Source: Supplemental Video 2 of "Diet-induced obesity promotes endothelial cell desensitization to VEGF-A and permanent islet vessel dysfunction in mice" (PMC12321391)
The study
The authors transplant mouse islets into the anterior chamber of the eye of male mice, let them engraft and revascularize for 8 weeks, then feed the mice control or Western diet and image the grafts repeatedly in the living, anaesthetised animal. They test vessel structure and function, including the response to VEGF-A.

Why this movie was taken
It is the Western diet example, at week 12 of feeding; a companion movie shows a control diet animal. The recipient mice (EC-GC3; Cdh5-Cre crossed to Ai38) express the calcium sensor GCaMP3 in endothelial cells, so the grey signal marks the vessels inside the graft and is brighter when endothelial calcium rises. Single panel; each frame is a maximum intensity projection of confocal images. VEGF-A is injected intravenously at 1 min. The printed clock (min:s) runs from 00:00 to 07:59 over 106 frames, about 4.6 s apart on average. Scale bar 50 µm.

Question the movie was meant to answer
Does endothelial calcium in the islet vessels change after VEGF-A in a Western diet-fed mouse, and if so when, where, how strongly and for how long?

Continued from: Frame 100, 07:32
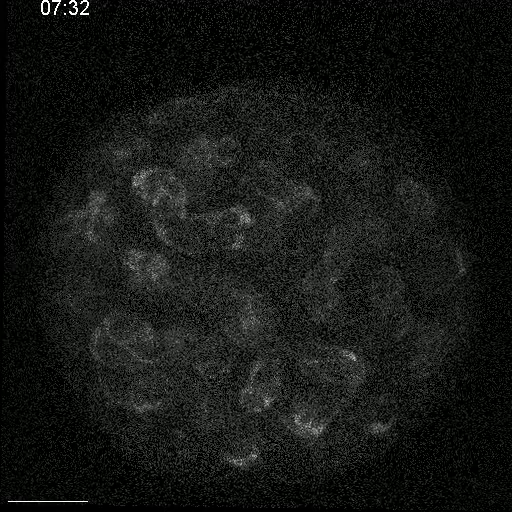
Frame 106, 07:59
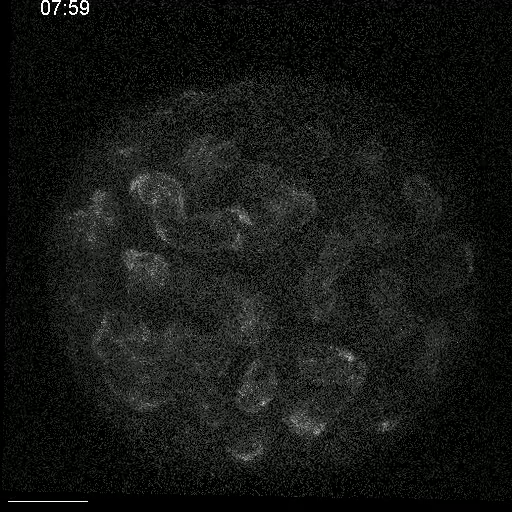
The islet endothelium ends the recording at its resting calcium level, about 7 min after VEGF-A. Every responding vessel, including the one below the centre, is within roughly 5–10% of its pre-injection GCaMP3 signal except the dim upper rim, which ends about 15% lower. The graft as a whole sits about 4% below rest. That small deficit leaves little room for bleaching or drift to have shaped the response. A second spot on the wide lower-right vessel at 07:55 is gone by 07:59 and is only flicker.

Overall, this endothelium made one clear, broad and reversible calcium response. It started within about 15 s of injection, passed half its rise at about 01:35, peaked near 02:48 at about 48% above rest for the whole graft and 100–190% on many walls, and was half gone by about 04:24. Nearly all visible vessels took part, starting almost together but ending at different times, the crescent, rounded vessel and vessel below the centre last. VEGFR2 signalling to calcium is therefore working after 12 weeks of Western diet. Whether diet makes it smaller or shorter needs the control animal.

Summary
Host endothelial cells line the graft's vessels, and their GCaMP3 reports calcium. In cultured endothelial cells, VEGF-A raises phosphorylated PLCγ1 and cytosolic calcium (PMC4467193); entry probably sustains the rise. Calcium was low and uneven until 01:08. A rise began at about 01:13–01:17 and reached nearly every visible vessel by 01:45: the rounded vessel near the upper rim, the rim itself, the lower-left fork, the vessel below the centre, the upper central and curving vessels, and, more weakly, the right-hand and left oval vessels.

The signal was highest from about 02:00 to 03:20. The fork, upper rim and right-hand vessels then declined while the curving vessel's crescent kept climbing to 03:40–04:20. Half the graft-wide response was gone by about 04:24. The vessel below the centre was last, half gone at about 05:55 and at rest by about 07:13. By 07:59 the graft was within about 5% of its starting level. No wave was seen: vessels started almost together, as expected for a ligand arriving in blood.

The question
Yes: endothelial calcium rises clearly after VEGF-A in this Western diet-fed mouse. It starts within about 15 s, passes half its rise at 01:35, and peaks near 02:48 at about 48% above rest over the whole graft and 100–190% on many walls. It lasts about 3 min at half height, and nearly 6 min from start to finish in the slowest vessel. The return to baseline argues against bleaching; tilt changes outlines but not the common course.

In the companion control diet animal, the rise starts just as fast but is larger and longer. Over an equal area of its brightest-responding vessels, signal rises about 220% against 120% here, falls by half at about 05:37 against 04:33, and stays above 80% of peak for about 160 s against 80 s. About twice as much area responds. This would fit a response that is blunted and shortened, not delayed, after Western diet. It is one animal each, with different vessel patterns and unknown display scaling, so the movies suggest this and do not establish it.

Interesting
1. Start times agree but end times differ. Most responding tissue passes half-rise within about 15 s, yet the fork's inner limb is half gone by 03:25, the crescent by 04:56 and the vessel below the centre by 05:55. Calcium entry, pumping or VEGFR2 level may differ between cells. Confidence: high for the timing, low for the cause. Test: track cells volumetrically with a calcium-independent marker, with and without blocking store-operated entry.

2. High signal stays on one side of a lumen, as in the crescent and the vessel below the centre, beside dimmer walls. The crescent rises while neighbours fall, so reporter level alone cannot explain it; neighbouring cells may be weakly coupled. Confidence: moderate. Test: stain connexins and GCaMP3, and stimulate single cells optically.

3. Many outlines here are about 17–25 µm across, and one about 40 µm, whereas most control-diet vessels appear as filled tubes about 6–13 µm wide. High-fat diet widens native mouse islet capillaries by about 35% (PMC9259887), so diet-related dilation is plausible, but grafts also vary. Confidence: fairly high that the outlines are wide, low on the cause. Test: fill lumens with dextran, label pericytes, and compare both diets before and during feeding.

